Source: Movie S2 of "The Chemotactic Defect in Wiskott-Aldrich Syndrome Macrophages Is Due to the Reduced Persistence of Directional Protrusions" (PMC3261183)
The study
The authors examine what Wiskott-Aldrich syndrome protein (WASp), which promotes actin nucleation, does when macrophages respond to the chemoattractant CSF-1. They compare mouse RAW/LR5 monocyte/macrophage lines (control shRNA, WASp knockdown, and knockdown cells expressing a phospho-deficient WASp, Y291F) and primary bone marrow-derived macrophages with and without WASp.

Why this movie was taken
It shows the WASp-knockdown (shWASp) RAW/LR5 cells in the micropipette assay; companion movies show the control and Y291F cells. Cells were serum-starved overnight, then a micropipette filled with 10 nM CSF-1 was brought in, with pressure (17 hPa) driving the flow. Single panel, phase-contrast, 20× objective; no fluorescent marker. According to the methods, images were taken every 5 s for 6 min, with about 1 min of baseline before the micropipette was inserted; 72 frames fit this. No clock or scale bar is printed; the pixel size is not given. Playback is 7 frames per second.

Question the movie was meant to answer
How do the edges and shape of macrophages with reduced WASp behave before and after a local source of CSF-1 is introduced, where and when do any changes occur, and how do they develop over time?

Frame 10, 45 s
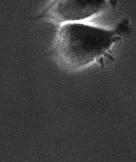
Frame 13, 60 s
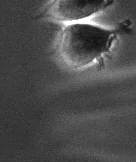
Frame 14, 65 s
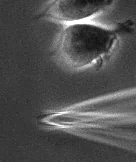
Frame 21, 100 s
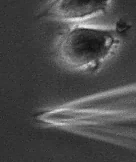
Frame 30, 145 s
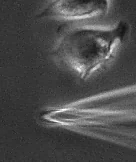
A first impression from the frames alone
The later front may be a pre-existing ruffle site that slides along the edge from about when the pipette arrives. Frames: the dominant spike or loop beside the tapered end stays at nearly the same edge position from 20 to 50 s. From about 60 s the projection moves along the margin toward the pipette-facing side, almost steadily apart from a small setback near 100 s. By 140-170 s its position has become the blunt point. The notes describe a shift and then a point but do not join them into one travelling site. Established: chemotactic cells can steer by biasing existing protrusions instead of starting new ones, and actin waves can travel along an edge. Inference: CSF-1 may have released or biased sideways travel of an existing protrusion zone in a cell low in WASp. The zone stops well short of the margin facing the tip, which could reflect weak guidance. The match with pipette arrival rests on one cell, and a spontaneous wave or flow could do the same.

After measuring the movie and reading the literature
Ruffles slid along the edge before CSF-1 arrived
In one WASp-reduced macrophage, folds of membrane were already gliding along the cell edge before the attractant pipette arrived, with a brief pause just before it came in, and the later protrusion grew about where the moving folds had reached.

The first reader proposed that a ruffle site beside the tapered end stayed put until the CSF-1 pipette arrived at about 60 s, then slid round the edge and became the front. In this one cell the sliding is real; the timing that gave it meaning is not. The deciding tests, a buffer pipette and a pipette on the other side, do not exist here.

Dark folds move down the free margin from the tapered end to the place that later becomes pointed, as sloping kymograph streaks. The motion starts within the first frames. The bright spot at the leading base averages 7.3+/-1.3 px/min at 0-55 s and 7.3+/-1.1 at 60-100 s; in the supposedly stationary window, 20-50 s, 7.7+/-2.7. Fold 1 moves 6.3 px/min at 0-55 s; fold 2 moves 7.0 before and 6.3 just after 60 s. The cell body is stable over frames 1-13. The reader's own refuting result, drift before the pipette, is met.

Some measurements pull the other way. All three tracks nearly stall at about 40-60 s and then resume, and row correlation for frames 7-13 is not clearly above zero. A restart when the pipette came in is therefore possible. One streak near the tapered end drifts in the opposite direction, so 3 of 4 streaks go toward the pipette side.

Nor is it one site. Fold 1 fades, fold 2 splits off ahead and reaches the point, fold 3 follows from about 95 s. Advance becomes faster only at about 105-120 s, partly through a handover between bright patches, close to the protrusion onset plotted in Fig. 2D. CSF-1 may act on the zone late, by growth, acceleration or capture; this movie cannot tell these apart.

By eye, 0 of 4 other movies repeat the slide. The control's response begins on a quiet margin; in wild-type primary cells an old fold fades and new ones form nearer the tip. In WASp-null primary cells the protrusion exists before the pipette and grows asymmetrically, a partial echo.

The point stops about 20 degrees short of the tip's bearing (approximate). 'Weak guidance' is unsupported: the paper reports equal directionality for shWASp and control cells.

The paper text read does not describe lateral travel, and its kymographs do not display it. Edge-travelling ruffles and protrusions are known, including spontaneous ones, as is steering by existing pseudopods in Dictyostelium. This is an ordinary process, useful mainly as a caution that baseline ruffles can be mistaken for a response.

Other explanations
Not all exclusive.
(1) CSF-1 started the slide at about 60 s (first reader). For: zone ends on the pipette side. Against: motion from about 10 s. About 5%. Weaker form, CSF-1 restarted a paused slide at 60-65 s. For: near-stall at 40-60 s. Against: the pause is a few frames and 1-2 px, and later speed equals earlier speed. About 15%.
(2) CSF-1 captured or sped up a moving zone about 45-60 s later. For: fold 2 rises from 6.3 to 13.7 px/min, fold 3 runs at 19 px/min. Against: overlaps the change of margin shape against a fixed sampling curve and a patch handover; no control. About 35%.
(3) A new CSF-1 front formed independently and met the old ruffles. For: new bright patch at 110-120 s; S1 and S4 form fronts without a travelling fold. Against: fold 2 can be followed to the point. About 25%.
(4) Flow from the pipette. Against: motion precedes it. Under 5% for the slide.
(5) Drift, rotation or focus. Against: centroid stable over frames 1-13, neighbouring streaks moving in opposite directions. Rolling of the tapered end is not excluded. About 5%.

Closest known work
Nearest, PMC6705860 (passages opened): peripheral ruffles in crawling microglia are lateral waves that precede a turn, without external stimulus. Same: ruffles along an edge, macrophage-lineage cell, ahead of a new direction. Differs: about 6 s period, no gradient, no WASp loss. It likens them to the lateral membrane waves of Dobereiner et al. 2006 (not opened).
PMC3914813 (passages opened): notes earlier observations of protrusions travelling round the perimeter and models spontaneous ones.
PMC3305346 (passages opened): Dictyostelium shape waves and sideways-moving protrusions.
PMC2729408 (passages opened): shallow gradients bias pseudopods that mostly split from existing ones; splitting, not gliding, many cells.
PMC12088397, PMC13012077, PMC7380942: search results only.
Left as new: one example of such travel before and during a CSF-1 response in a WASp-reduced macrophage; nothing about mechanism or WASp.

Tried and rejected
Threshold-based leading front: slopes varied widely with threshold and curve offset (some even changed sign), so dropped. Break at 60 s in the spot track: better than none, much worse than 100 s, and driven by the patch handover at 110-120 s. Drift rejected for frames 1-13 only; repeated frames rejected. My first draft said the centroid was stable to frame 19; it is not, and this is corrected. No um conversion: pixel size not given. Literature searches gave general ruffle and wave papers.

